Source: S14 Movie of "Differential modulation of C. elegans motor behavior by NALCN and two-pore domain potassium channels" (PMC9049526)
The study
The authors work with the nematode Caenorhabditis elegans. They mutate genes for two-pore domain potassium (K2P, "TWK") channels, alone and in combination, and score body curvature and touch-triggered forward and backward locomotion on agar plates.

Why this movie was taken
It is one of a pair (forward and backward) for the double mutant twk-48(lf) twk-40(lf), which carries loss-of-function mutations in two K2P channel genes. This is the "backward" movie. In this assay the head of a young adult is gently touched with a worm pick to trigger backward movement, which is followed until the animal stops or resumes forward movement. The large dark object at the top edge in the first frame is probably the pick, but no label says so. It is a single plain light view of one animal, with no fluorescent marker or colour code. No clock or scale bar is printed, and frame interval and scale are not stated.

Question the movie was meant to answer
How does an animal lacking both channels move and hold its body after a touch to the head?

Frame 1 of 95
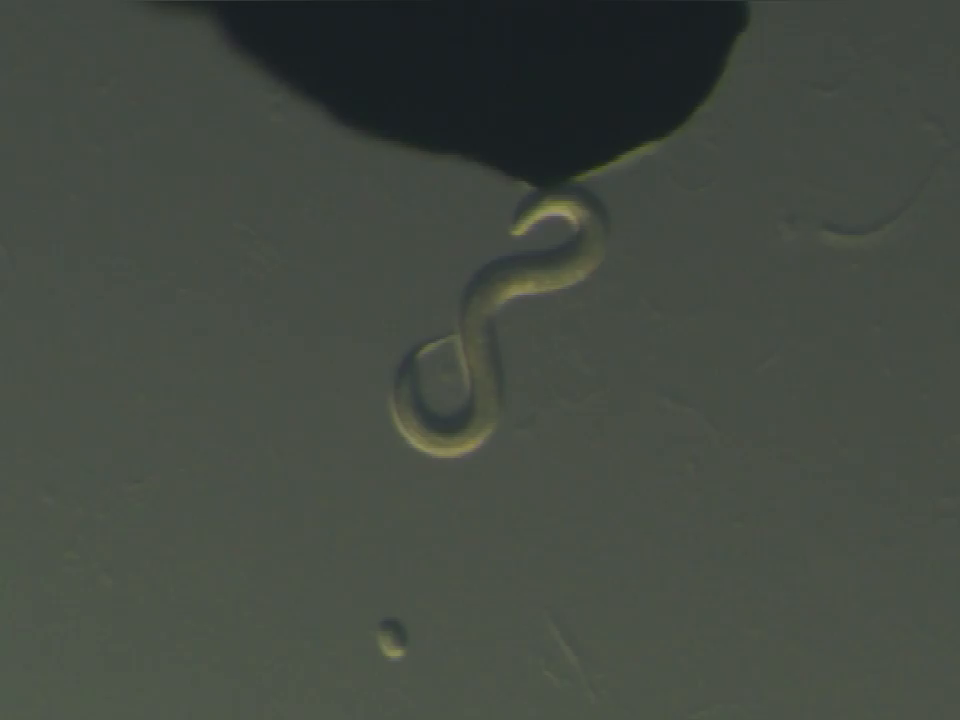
The animal is a C. elegans young adult whose body-wall muscles, dorsal and ventral, are driven by cholinergic motor neurons while GABAergic neurons relax the opposite side. In wild-type worms, gentle touch near the head excites the ALM and AVM receptor neurons, which engage AVD and AVA interneurons (PMC3614513); AVA then promotes the A-class motor neurons, and bends travel from tail toward head, pushing the body backward. B-class motor neurons drive forward waves. K2P channels leak potassium out of cells and hold the resting potential negative, so losing TWK-48 and TWK-40 should leave the cells that use them more depolarized and easier to excite. The test is whether this excess drive changes how deeply the body bends and how far, or how smoothly, it backs up.

The worm is already deeply bent: the probable pick meets the outside of a hooked anterior bend, and the body reverses curvature through its middle. The tapered tail bends round into a loop that almost reaches the trunk; a fine bright line completes the loop, partly thin tail tip and probably partly the edge of a fluid film. These bends are much deeper than the shallow waves of a wild-type crawler, which fits strong, one-sided muscle contraction. Contact with the pick or an ongoing turn could also deepen the anterior hook, and one frame cannot show whether a reversal has begun.

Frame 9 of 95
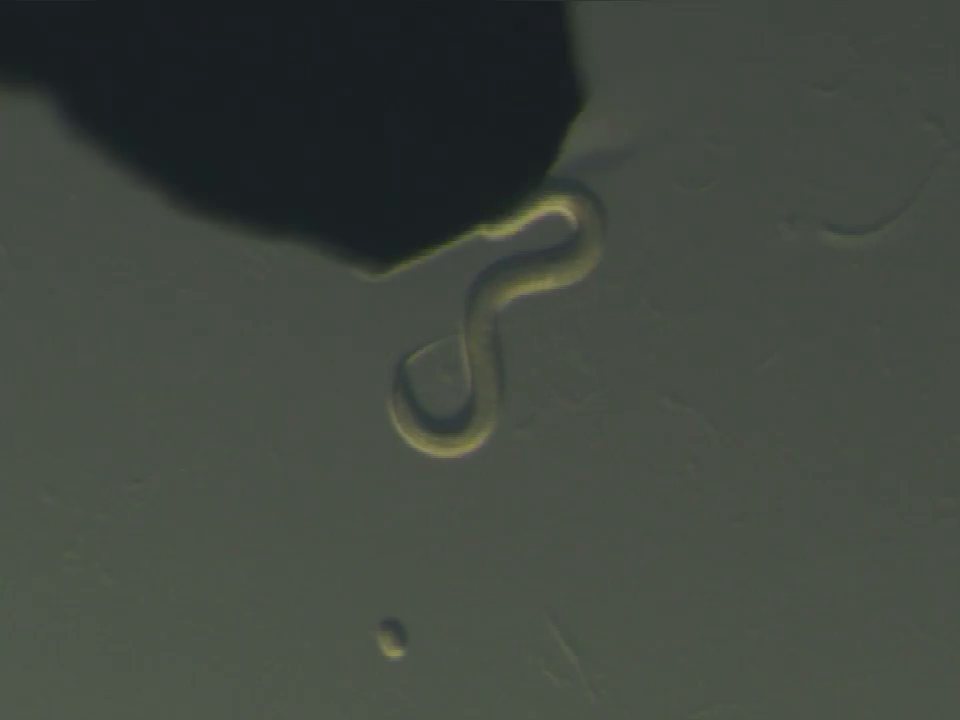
The head is now receiving the touch, and the worm has shifted forward, not backward. The dark object has swept along the anterior end and lies against the head, confirming that it is a hand-held tool, almost certainly the pick. The head has swung outward, the anterior hook has opened, and the head tip reaches about one body width farther. At the other end the tail tip has drawn back from the trunk along its loop by roughly half a body width. Both ends therefore move headward while the bends keep their places, so the body has slid forward through its own track.

The worm may have been crawling forward under B-class drive when it was touched, or the pick may have dragged the head and pulled the body after it; head muscles may also have bent the head outward. The frames before this repeat the opening image, so the slide itself is not seen and its duration is unknown.

The backward circuit has not yet produced visible thrust. The steep curvature persists away from the contact, so the pick alone does not explain it. Sustained muscle contraction from excess excitation fits, but a worm can also hold its posture in a fluid film.

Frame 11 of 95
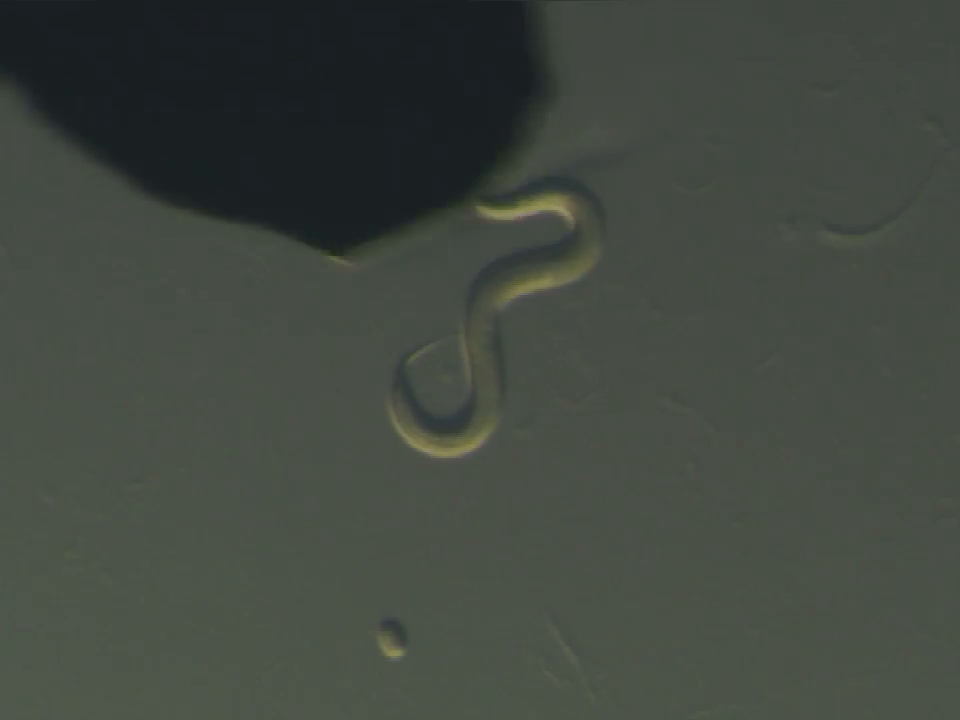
The touch is ending, and the worm still has not launched a reversal. As the pick lifts off most of the anterior body, only the head moves: it swings toward the withdrawing tool and its tip curls slightly that way, opening the hook a little more. Head muscles, which have their own motor neurons and can bend separately from the trunk, may be doing this. The tip still lies at the edge of the pick, though, so drag or the fluid film between them could equally pull it.

The hook stays deep with the pick largely clear of its outer side, so continued pressure is not what maintains it, which weakens that explanation from the first note. The forward slide has stopped: the tail tip keeps its exact place in the loop, so the body is moving neither forward nor backward along its track. Persistent muscle contraction in the double mutant remains plausible, but surface tension on agar can also hold a paused worm in its existing shape.

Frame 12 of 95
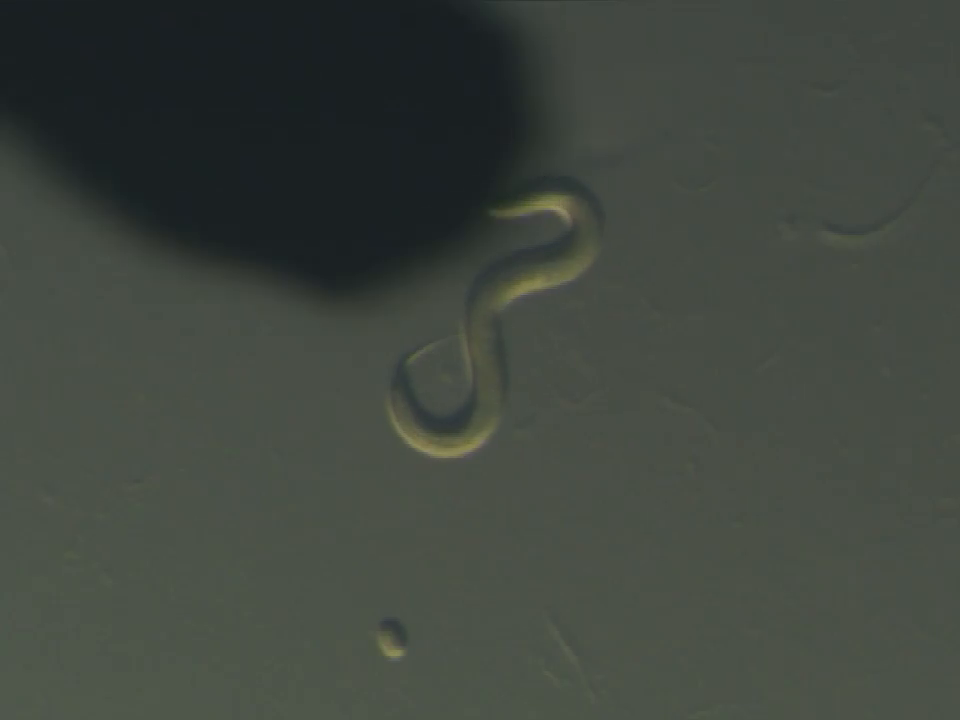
The worm has still not clearly answered with backward movement, although the touch itself now seems to be over. The pick goes out of focus along its whole edge, which fits it being lifted off the agar. The anterior hook and mid-body bend stay in place, and the tail tip does not advance along its loop, so A-class motor neurons show no sign yet of driving the body backward.

The visible head tip looks slightly shorter, but the blurred pick overlaps it, so this is not good evidence that the head is pulling back. The deep posture persisting as the pick lifts further weakens pressure as its cause. It remains compatible with sustained muscle contraction in the double mutant, or with a paused body held by the fluid film. Only one frame has passed and its duration is unknown, so this stillness could be ordinary response delay and cannot yet be called a failure to reverse.

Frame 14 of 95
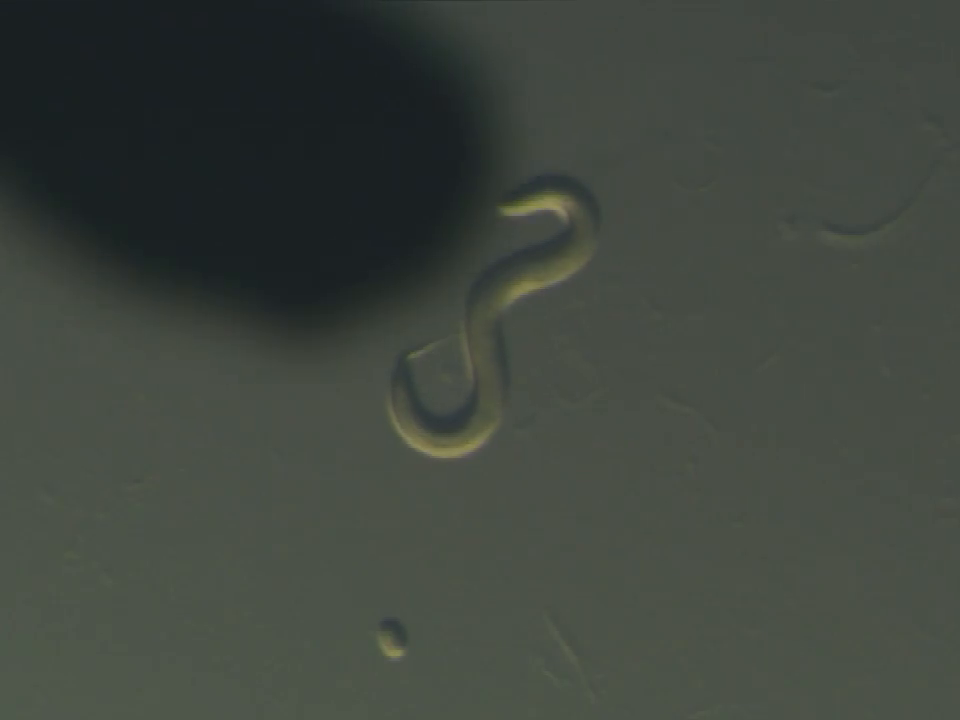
The worm may be starting to respond, but the tail has not yet joined in. The head tip now lies clear of the pick and sits slightly closer to the anterior hook, looking shorter and blunter. With the overlap gone, this is better evidence for a small pull-back than before. Head or neck muscles could be contracting, or the head could be recoiling as the film between it and the pick breaks.

At the other end, the tapered tail still lies in its loop, but the fine line joining it to the trunk changes from a gentle arc to a straighter segment with a sharper corner. The thicker part of that line next to the body is probably the thin tail tip, bending slightly, an early sign of posterior muscle activity. The fainter part is probably a fluid edge stretched from tail to trunk.

The tail gains almost no ground, so most of the head's withdrawal is local shortening or bending and A-class motor neurons are not yet visibly pushing the whole body. The deep posture outlasts contact with the pick.

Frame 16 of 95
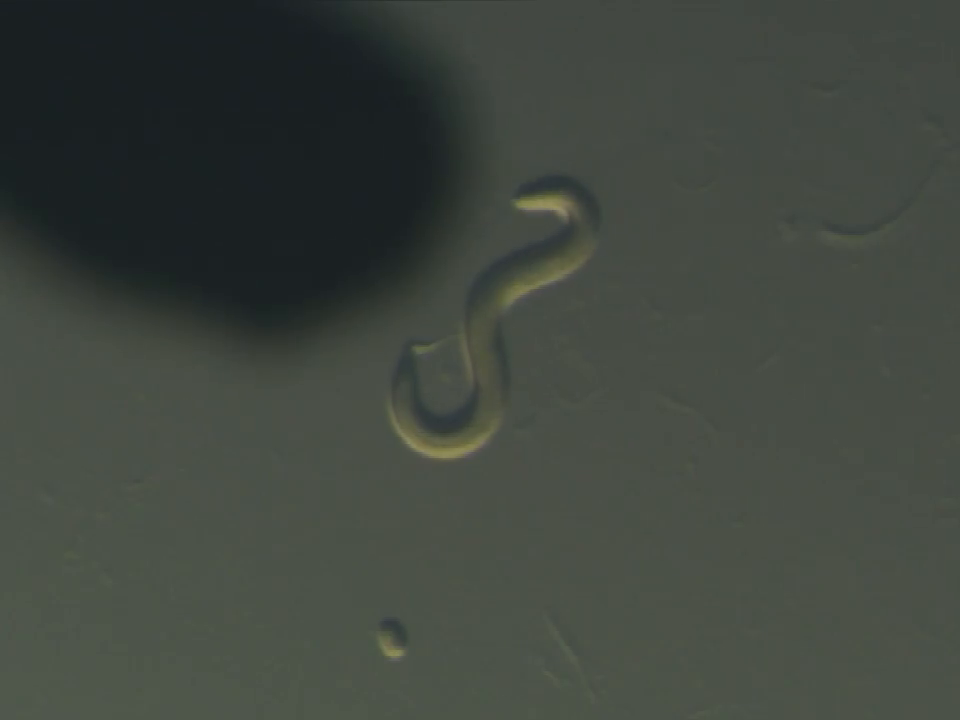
The worm has probably begun a slow reversal, sliding backward along its own body path. The head tip keeps drawing into the anterior hook after the pick has moved clear, which weakens recoil from the tool. At the other end, the bent corner at the tail advances slightly as the head shortens its reach, so the two ends shift in the same tail-first direction. Head withdrawal alone would not explain the tail shift, though it is small and much of the line joining the tail to the trunk is probably a fluid edge.

A crawling worm slides through bends that stay fixed on the agar, so those bends move headward relative to its body even though they look still. AVA and A-class motor neurons are therefore probably starting to drive the trunk. The movement is still only a fraction of a body width, and the deep curvature persists during it.

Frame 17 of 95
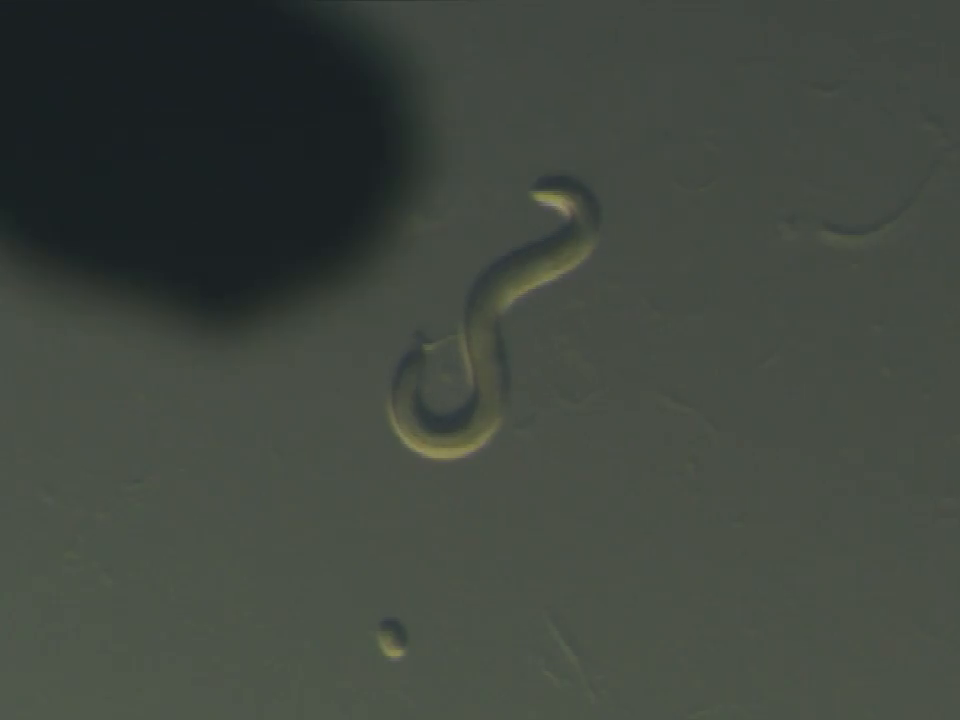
The worm is now backing up, which strengthens the tentative reversal call. Its head tip withdraws roughly half a body width farther around the anterior hook, the tail end pushes about a third of a body width farther round its loop, and the body between them stays in nearly the same curved track. This fits A-class motor neurons, promoted by AVA, passing contraction headward so that each segment slides into the bend behind it. The pick is well clear and still receding, so the worm's own muscles are the likely source of thrust.

The fine tail tip also flicks over: it pointed toward the trunk and now points out of the loop, while the line to the trunk stays where it was. That line is therefore mostly fluid edge. The flick may be the first opposite bend at the tail, or simply release of the tip from the film.

Losing both channels has therefore not abolished reversal. The deep bends persist during movement, so they are not just a paused posture, though excess excitation remains an inference.

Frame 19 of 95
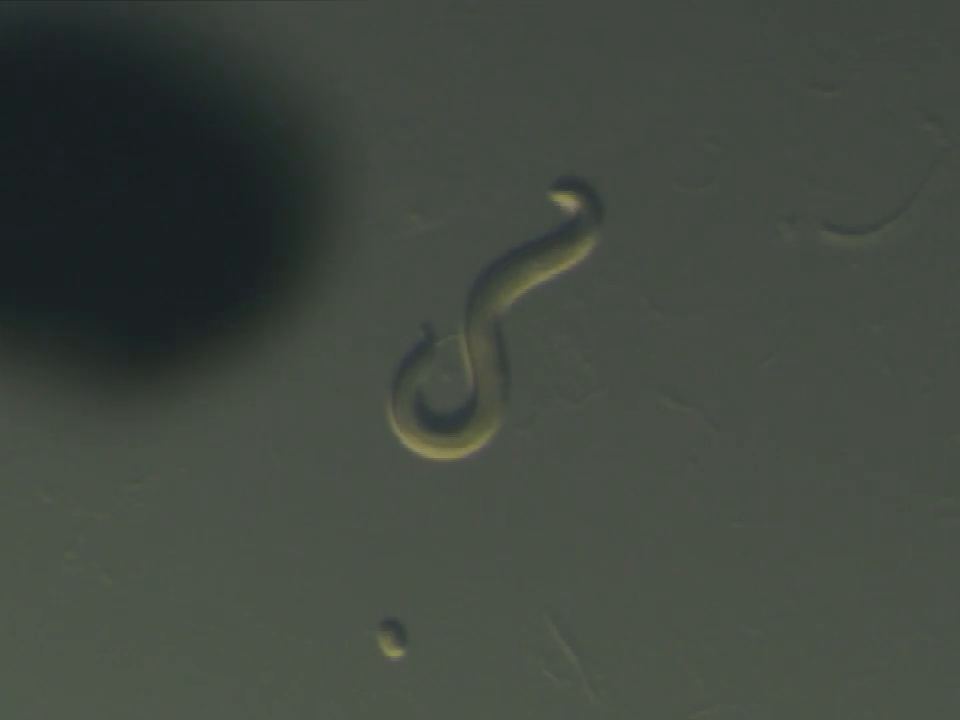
The worm keeps reversing, and its thrust still comes from waves running through an almost unchanged track. The head side of the body shortens by nearly half a body width around the anterior hook, and the tail side lengthens by about a third, so the two ends now move by similar amounts. That match is what a whole-body slide should give, as AVA and A-class motor neurons drive the trunk backward. The pick recedes farther, so the tool is not pushing. All this displacement arrives in one step; the pick also stands still just before it, so that pause is probably a repeated image rather than hesitation by the animal.

The tail tip points out of the loop, alongside the trunk rather than into it, and keeps curving against the posterior loop, so the opposite bend is probably an active one beginning at the tail. The posterior loop stays deep as tissue slides through it, meaning that successive segments adopt the same strong curvature. That fits excess excitation of motor neurons or muscle, but this view cannot separate those sites.

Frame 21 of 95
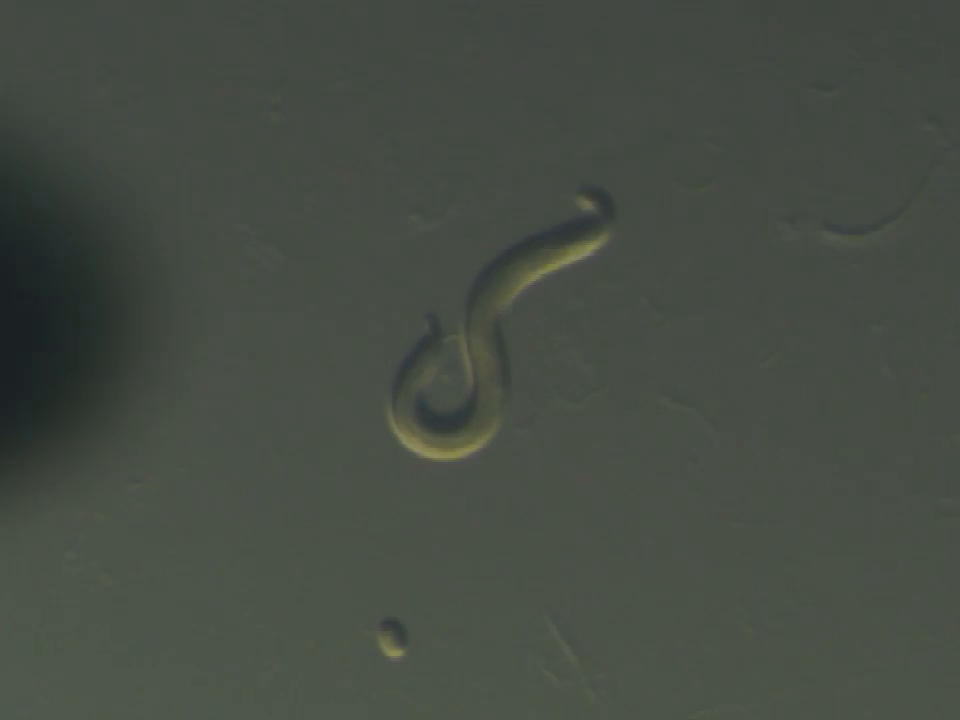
The worm is still backing up at a steady pace. Its tail gains about another third of a body width, and the head side of the body shortens by a similar amount as the last of the head is drawn round the anterior hook and now shows as a short, folded stub. The anterior trunk behind it straightens and reaches farther out, carrying the hook with it, so the front of the track is no longer fixed while the posterior loop is.

The two ends match again, so this is mainly thrust along the body, as expected if A-class motor neurons keep passing contraction headward, rather than the head merely folding. The anterior trunk straightening behind the shrinking head bend fits the old bend running off the head while a new one follows it from behind.

The tail tip stands clear of the loop and bends away from the trunk, so the next bend is developing at the tail. Losing both channels leaves the backward wave running, still with very deep curvature. The pick has nearly left the field.

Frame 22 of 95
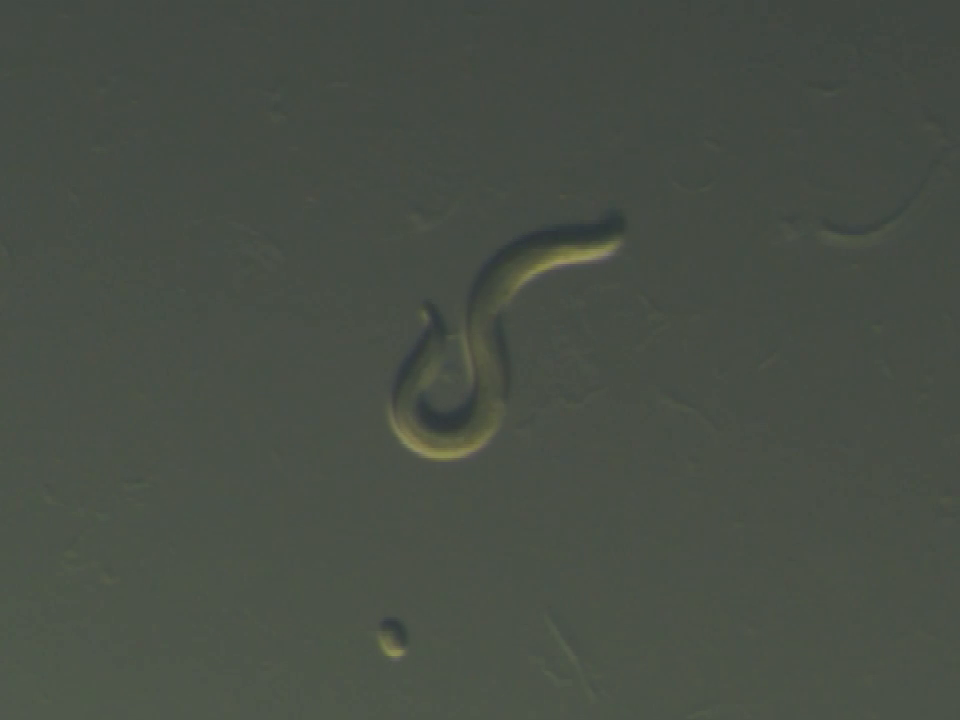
The reversal now has the look of a full backward wave. The mid-body bend spreads headward into the anterior trunk, which arches over, while the opposite head hook all but disappears, leaving only a slight upturn at the tip, and the head ends almost in line behind the trunk. The head gains little outward reach as the hook opens, so much of it has probably been drawn back through the bend rather than simply straightened. The tail advances by about a third of a body width, close to what the head side loses, though head muscles may also be relaxing.

The outward turn of the tail tip, against the curve of the posterior loop, now includes thicker tail behind it, which makes it more likely to be the next bend from tail A-class motor neurons than a tip freed from the fluid film. The pick is gone, so the worm supplies the thrust. The double mutant can thus pass bends headward, although the posterior loop remains deep.

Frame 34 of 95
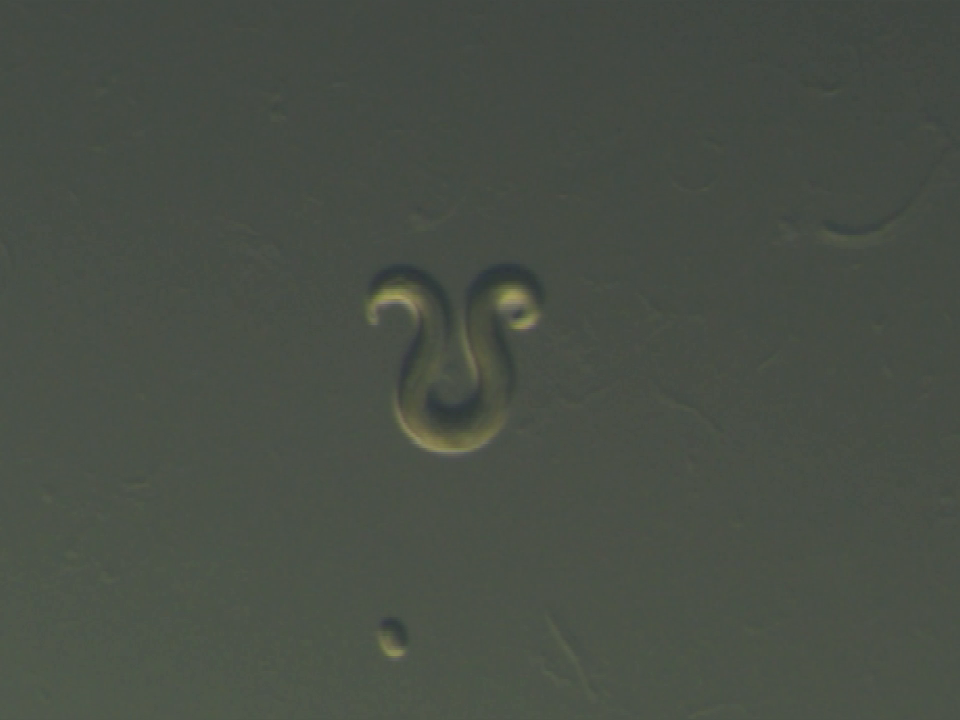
The double mutant is now clearly reversing, with a new bend begun at the tail. The outward turn in my last note grows steadily into a full hook curving opposite to the mid-body loop, and the tapered tail advances roughly two to three body widths along it. The loop barely shifts on the agar, so the trunk is sliding through it while bends move headward relative to the body. Tail A-class motor neurons are probably starting each bend and their neighbours passing it forward.

Meanwhile the anterior trunk shortens as it is drawn back, and the head rolls into a tight curl. That curl is much tighter than the arch behind it, so head and neck muscles are probably contracting strongly on one side, beyond the trunk wave.

Wave initiation and propagation therefore survive loss of both channels, but all three alternating bends are deep, so the worm folds up and its net displacement is small. Excess excitation of motor neurons or muscle would fit, though its site remains unresolved.

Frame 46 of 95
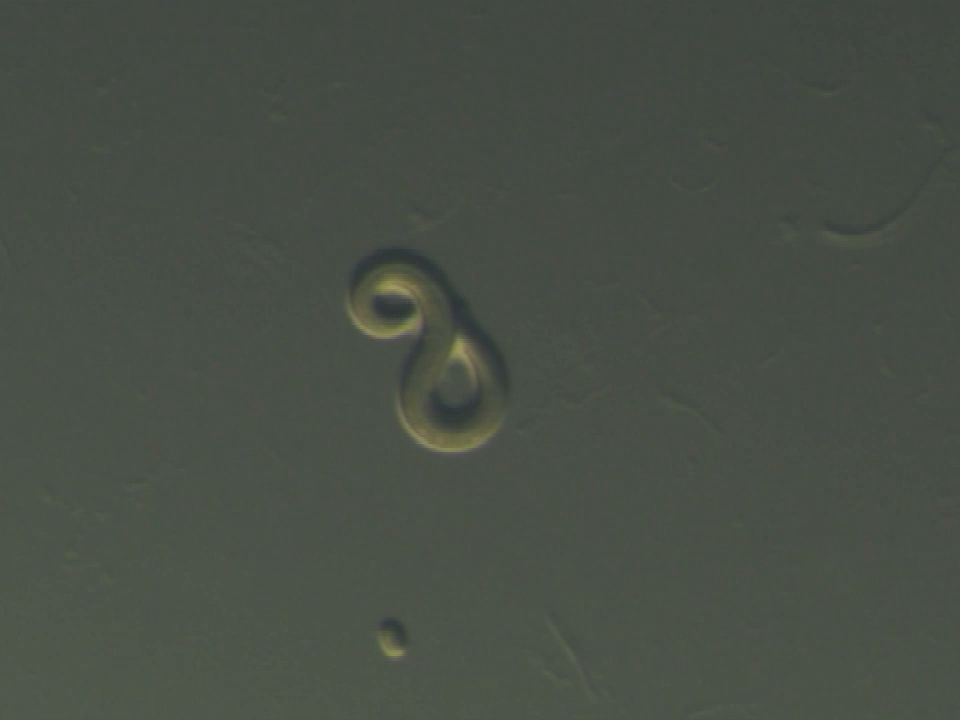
The double mutant is still reversing, but its bends are now so deep that the body closes on itself at both ends. The tapered tail advances around its hook until it meets the trunk, while the head curl shrinks as the anterior body is drawn back. The mid-body loop barely moves on the agar, so the trunk is still sliding through it as A-class motor neurons probably pass bends headward.

At about the moment the tail touches, the head loses its opposite curl abruptly, within one image, and lies against the posterior trunk, closing the mid-body loop. The backward wave reaching the head could do this, as could neck muscles bending it as in the omega turns that often end wild-type reversals (PMC3614513). The suddenness also suggests that fluid film pulled the touching surfaces together.

Self-contact does not stop the reversal: the head keeps creeping back along the trunk and the tail keeps feeding round its loop, only a little more slowly. Excess excitation could explain such coiling: waves still travel, but the worm gains little ground. No forward wave is visible.

